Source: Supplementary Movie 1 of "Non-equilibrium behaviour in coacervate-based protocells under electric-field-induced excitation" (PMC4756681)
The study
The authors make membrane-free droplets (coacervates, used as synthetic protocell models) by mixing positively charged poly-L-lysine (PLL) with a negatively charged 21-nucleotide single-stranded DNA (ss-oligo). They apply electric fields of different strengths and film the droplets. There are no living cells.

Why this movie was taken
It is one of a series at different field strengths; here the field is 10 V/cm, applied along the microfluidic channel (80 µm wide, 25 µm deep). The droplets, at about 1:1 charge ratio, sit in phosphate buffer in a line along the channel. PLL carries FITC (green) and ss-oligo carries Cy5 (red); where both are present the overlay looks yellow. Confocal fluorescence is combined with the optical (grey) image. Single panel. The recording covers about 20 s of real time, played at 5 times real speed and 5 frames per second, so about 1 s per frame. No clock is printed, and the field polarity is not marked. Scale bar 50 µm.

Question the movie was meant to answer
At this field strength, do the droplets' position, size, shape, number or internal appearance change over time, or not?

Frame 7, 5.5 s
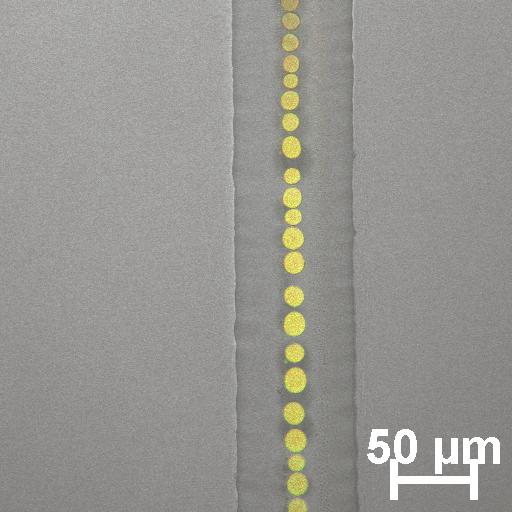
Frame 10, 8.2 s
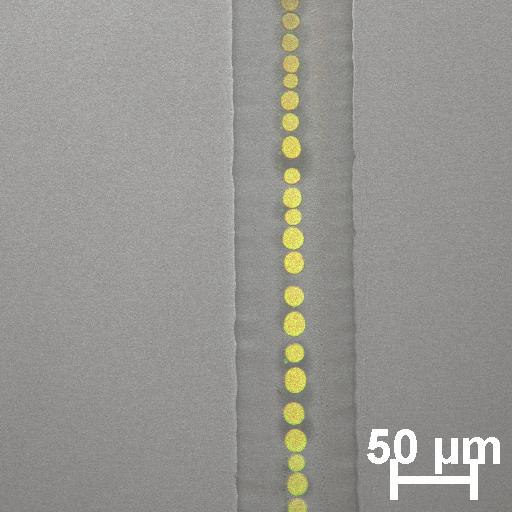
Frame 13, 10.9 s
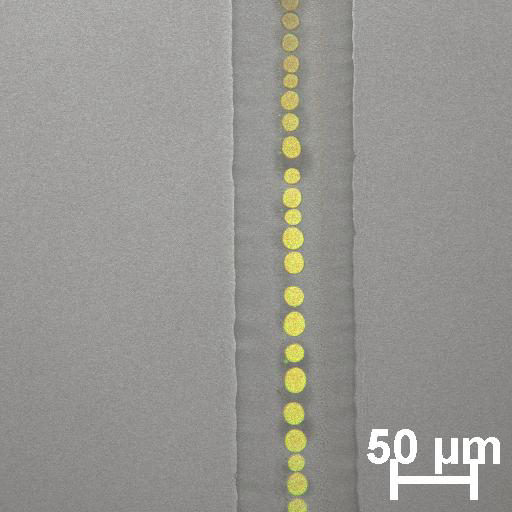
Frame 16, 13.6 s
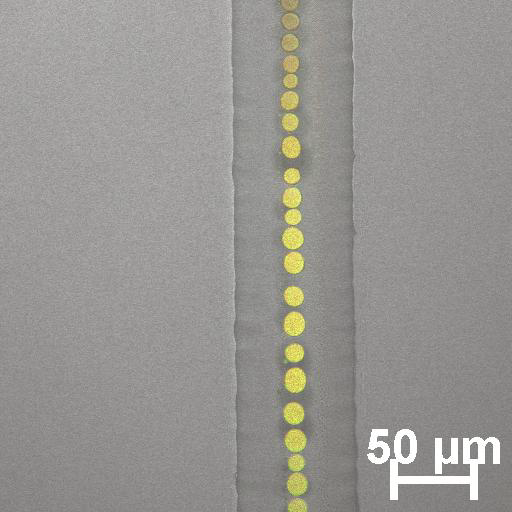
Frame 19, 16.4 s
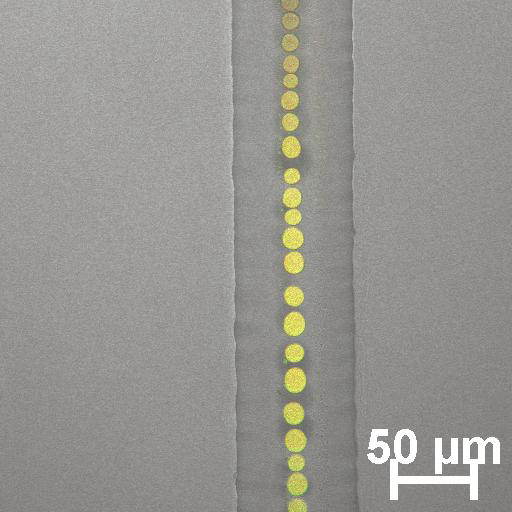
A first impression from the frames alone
Reversible sub-visible parting of Cy5-oligo and FITC-PLL at a field that otherwise changes nothing. By eye the droplets do nothing. The measurements in the notes show Cy5-oligo weighted toward the far-end face relative to FITC-PLL from about 3.6 s, reaching 4 to 5% from half to half, with the same sign in nearly every droplet and none across the channel. It is gone by 20.0 s. Opposite pulls on polyanion and polycation explain this and would make it a precursor of the vacuoles seen at higher field. The main rival is a rigid shift between the two colour images. For a 12 µm droplet, a Cy5 displacement of only about 0.2 to 0.25 µm (about a third of a contact-sheet pixel) would give a similar edge-weighted difference.

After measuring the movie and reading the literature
"Unchanged" droplets hide a reversible DNA-polylysine colour gradient
In a weak electric field that the authors say changes nothing, nearly all DNA-polylysine droplets become a few percent richer in DNA colour relative to polylysine colour toward one end and even out in about two seconds, yet that end faces the negative electrode, the opposite of what simple electrical pulling predicts.

First, what went against the reading or could not be tested. The sign is wrong for simple opposite pulls, FITC alone shows no significant gradient, and vacuoles do not favour either end. Polarity reversal, swapped dyes, raw channels, z-stacks and tracers are unavailable, so the cause is untested.

The movie was offered as the quiet case: at 10 V/cm droplets neither move, swell nor form vacuoles, and the paper calls them essentially unchanged. The first reader saw a faint colour tilt and worried that it was misregistration.

The tilt is there. In 18 of 19 droplets the Cy5-minus-FITC contrast between upper and lower halves rises above its pre-field level, by 0.0405±0.0046 on average. It builds over several frames and is gone by frame 23. Split pre-field frames give 10/19.

The misregistration rival fails. Removing the outer 4 px leaves three quarters of the signal, in 17/19 droplets, and size does not scale with diameter. Synthetic compressed droplets show that a one-third-pixel shift loses most of its signal, whereas a ±5% gradient reproduces the data. A lean of the dome-shaped droplets is harder to dismiss: they are already redder at the centre, and luma steps by 0.055 px. That step is far too small for a simple displacement, but a subtler geometric effect remains possible.

It repeats in 3 of 3 quantified movies, all of the same array or its remnants: absent before the field, present in 96-98% of objects early in it, absent after. It doubles from 10 to 30 V/cm, but is not monotonic at 40 and 50 V/cm.

Figs 1a and 2 mark the top as negative, and cations and PLL ejecta go up. The DNA colour is weighted to the top. I favour a driven open droplet, with entry-side accumulation as for calcein, but only at about 35%; internal flow, dye brightness and slice geometry are alive.

The tilt precedes vacuoles at 30 V/cm. If it seeded them, Supplementary Fig. 3 suggests they should sit on the PLL-rich side; they do in 4/7 and 4/9 droplets. Timing alone does not make a precursor.

The paper does not report this: Fig. 3d averages whole droplets. The nearest result is a small cation shifting reversibly within droplets at 50 V/cm. What is left as new is the tilt of the scaffold dyes and its direction, in one preparation, with searches limited to open papers.

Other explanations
1. Rigid FITC/Cy5 image shift (under 5%): against, interior slope, no 1/diameter scaling, field gating, simulation. 2. Codec/noise (under 3%): every frame differs, pre-field null flat. 3. Ordinary electrophoresis in a closed droplet (about 10%): needs the printed polarity or orientation to be wrong. 4. Droplet lean or section-height effect (about 12%): droplets are hemispheres, and Fig. 1b looks redder above and greener at the base without a field; baseline images are redder at the centre; droplet luma steps about 0.055 px toward the top with the field. These favour it. Against: that radial pattern would need roughly a 1 px displacement to give this tilt (inference), about 20 times what is seen, and a lean should tilt both colours the same way, which FITC does not do. The position step looks faster than the colour (67% and 90% of plateau in frames 5-6, against 42% and 44%), but the colour series is noisy. An internal change of shape without outline movement is not excluded. 5. Internal electrohydrodynamic flow (about 18%): reported in other coacervates, could also bring redder material from above into the slice; no flow is resolved here. 6. Local pH or salt changing dye brightness (about 12%): simple FITC-pH is disfavoured because most tilt is Cy5; Cy5 quenching is open. 7. Bleaching: does not reverse.

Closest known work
Nearest: PMC4756681 itself (opened), Supp. Fig. 4 and Fig. 5g: reversible end-to-end redistribution of a small cation, 2,3-DAP, inside these droplets at 50 V/cm. Left as new: a tilt in the scaffold polymer dyes themselves, at 10 V/cm where no change is claimed, with the anionic component on the cathode side. PMC9372540 (keyword passages opened): coacervates handled at about 10 V/cm, polarizable, convective motion of interior tracers; no polymer gradient in the passages returned. PMC8905490 (keyword passages opened): ssDNA mobility in ssDNA/pLL coacervates by FRAP, no field. Seven searches found no report of scaffold polymers parting along a field. A follow-up on field-induced circulation, recalled from memory, was not found, so prior report there is untested.

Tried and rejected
Rigid channel shift (erosion, profile, diameter, simulation). Noise null. Stage drift. Frozen frames. Saturation (0.35% or less). Vacuole position as a test of the precursor idea: no significant bias, idea not supported. Monotonic dose response: not found beyond 10 against 30 V/cm. Separate R and G profiles at 30 V/cm have a common residual that persists after the field, probably mask offset, and the difference keeps a smaller residual too (inner slope -0.036±0.010 after, -0.127±0.015 during); separate colours there are not used. Luma strip shift at 50 V/cm loses registration and is not used. Decay fit at 10 V/cm failed.

